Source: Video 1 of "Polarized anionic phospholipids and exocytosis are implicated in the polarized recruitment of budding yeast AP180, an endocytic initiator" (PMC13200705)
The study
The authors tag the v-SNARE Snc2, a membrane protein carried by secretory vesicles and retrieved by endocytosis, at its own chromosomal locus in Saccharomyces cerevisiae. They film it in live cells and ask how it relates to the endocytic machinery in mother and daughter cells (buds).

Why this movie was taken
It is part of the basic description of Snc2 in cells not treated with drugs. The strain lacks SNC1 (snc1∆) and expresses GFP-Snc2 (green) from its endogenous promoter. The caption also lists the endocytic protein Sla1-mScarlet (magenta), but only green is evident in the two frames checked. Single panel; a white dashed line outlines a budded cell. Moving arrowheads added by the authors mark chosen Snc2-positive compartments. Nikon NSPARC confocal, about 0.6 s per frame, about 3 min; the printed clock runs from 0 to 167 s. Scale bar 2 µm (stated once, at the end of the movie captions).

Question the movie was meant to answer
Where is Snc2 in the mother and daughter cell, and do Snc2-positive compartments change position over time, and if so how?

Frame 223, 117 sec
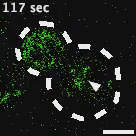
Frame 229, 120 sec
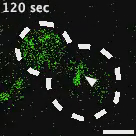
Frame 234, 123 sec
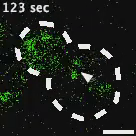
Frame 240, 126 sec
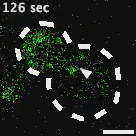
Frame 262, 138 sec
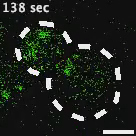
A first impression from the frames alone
A mother Snc2 compartment advances to the neck, briefly extends into it, then draws back and parks there. Seen: the marked body keeps a neckward heading from about 117 to 130 s. It touches the neck with a strand for about a second, retreats, and then stays within about 0.4 µm, roughly half a micrometre from the neck centre, to 167 s. Established: Myo2 carries vesicles and late Golgi elements along actin cables into buds. Inference: a whole TGN or endosomal element may be drawn to the neck and held there, perhaps passing small carriers forward while the parent stays in the mother. A crossing that is started but not completed suggests a capture or size-limited step at the neck, which the background does not describe.

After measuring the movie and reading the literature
Yeast membrane compartment reaches bud neck, then stops
In one yeast mother cell, two neighbouring membrane compartments carrying the protein Snc2 moved to the opening of the bud, signal briefly lit up the opening, and a compartment then stayed just inside the mother, but many compartments far from the opening stay just as still.

What is not shown. This is one event in one cell in a single view. The tests that would establish a hold at the neck (z-stacks, organelle and septin markers, actin or Myo2 loss, many cells) cannot be run on these movies. The one available test of whether the flash at the neck was drawn out of the marked compartment failed: the compartment's dimming is within its usual fluctuations, and 20% of time-shifted traces look as good.

What is seen. Between about 120 and 130 s a Snc2 compartment in the mother moves 1.2 µm almost straight to the bud neck at 0.13 µm/s, with a companion 0.7-0.9 µm away following a parallel path. None of 11 other mother tracks in this movie and none of 22 in two Movie S2 cells covers as much ground towards the neck in 9 s, although the authors picked this run for its motion. At 129-131 s the bud rim at the neck brightens well above anything else recorded there. Signal is not seen to pass further into the bud. A compartment then stays 0.6-0.7 µm from the neck for 34 s, moving at most 0.3 µm from its mean position. The companion merges into view with it, so which body stayed is uncertain.

What it means. The speed suits endosomes (about 125 nm/s) and not single secretory vesicles (about 3 µm/s); identity and motor remain inference. The proposed capture or size-limited step is not supported. In matched 20-s windows, 10 of 16 other mother tracks are as still as the parked one, nine of them more than 2 µm from the neck. Two measurements lean the other way: in the same cell only one of four long tracks is as still, and the near-neck zone is occupied in 96% of later frames against 16% before the run. These leave a hold possible but do not require it. Movie S2 repeats neither touch nor retreat (0 of 2 cells).

What was known. The authors report this approach in their caption and text and in Figure 1C, reading it as polarized secretion. Figures 2, 3, S1 and S3 do not show the later part. Only the brief neck signal and the stay are left as new, as a minor unreplicated addition. The main late-Golgi inheritance paper could not be opened. The useful point is modest: arriving at the neck is not evidence of delivery into the daughter.

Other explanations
(a) Capture or size-limited step at the neck (first reader): about 0.1. For: parks after the touch; higher near-neck occupancy afterwards; only 1 of 4 same-cell comparison tracks is as still. Against: 9 tracks far from the neck are as still; no entry beyond the rim; n = 1; septin, actin and Myo2 tests cannot be run here. (b) Rim flash: extension of a mother compartment about 0.5; separate bud element, vesicle, or out-of-plane object about 0.5. Timing and continuity of position favour extension, and the bud interior next to the rim does not brighten first; the intensity-exchange test failed, and a faint neck-side spot already existed at about 100-113 s. (c) Chance run by confined diffusion: about 0.05; 0 of 33 comparison tracks match, with author selection as a caveat. (d) Different compartments replacing each other in focus during the parking: about 0.2. (e) Drift, repeated frames or display artefact: under 0.03. (f) Late-Golgi relocation to the neck at cytokinesis (PMC10887072): about 0.05; authors call the cell medium-budded. These concern different parts of the event and do not sum to one.

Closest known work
Nearest: PMC13200705 (source, opened) reports the directed move of two mother compartments to the neck. Left as new: only the brief rim signal and the following 34 s stay, in one cell. PMC4775215 (opened): early endosomes move at about 125 nm/s, dependent on formin-built actin; same speed, no neck event in passages read. PMC9671497 (opened): vesicles leave Ypt31 TGN compartments and run to the bud at about 3 µm/s; faster and different objects. PMC8627559 (opened): scores organelles crossing the neck and suggests neck size could constrain inheritance; leaves out Golgi and vesicles. PMC10887072 (opened, review): Golgi relocates to the neck at cytokinesis. PMC6703704 (opened; no match for Snc1, bud neck or polarized). Rossanese et al. 2001 (PMC2185536), the main late-Golgi inheritance paper, could not be opened and may contain similar neck behaviour.

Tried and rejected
Body-to-tip signal exchange as proof of a strand: failed, and my earlier reading of it is withdrawn. Parking as a neck-specific property: not supported, 10 of 16 other tracks as still. Drift and repeated frames as the cause: rejected. Chance run: 0 of 33 comparison tracks match. Rim flash as ordinary rim noise: rejected. Sla1 contact: not testable, magenta is practically absent in the main movie (2.6e-5 of pixels versus 0.028 in S2). Track counts depend on the length cut-off: S2 has 22 tracks at the longer cut-off used in a check and 25 at 18 frames. Nine searches found no report of this sequence.

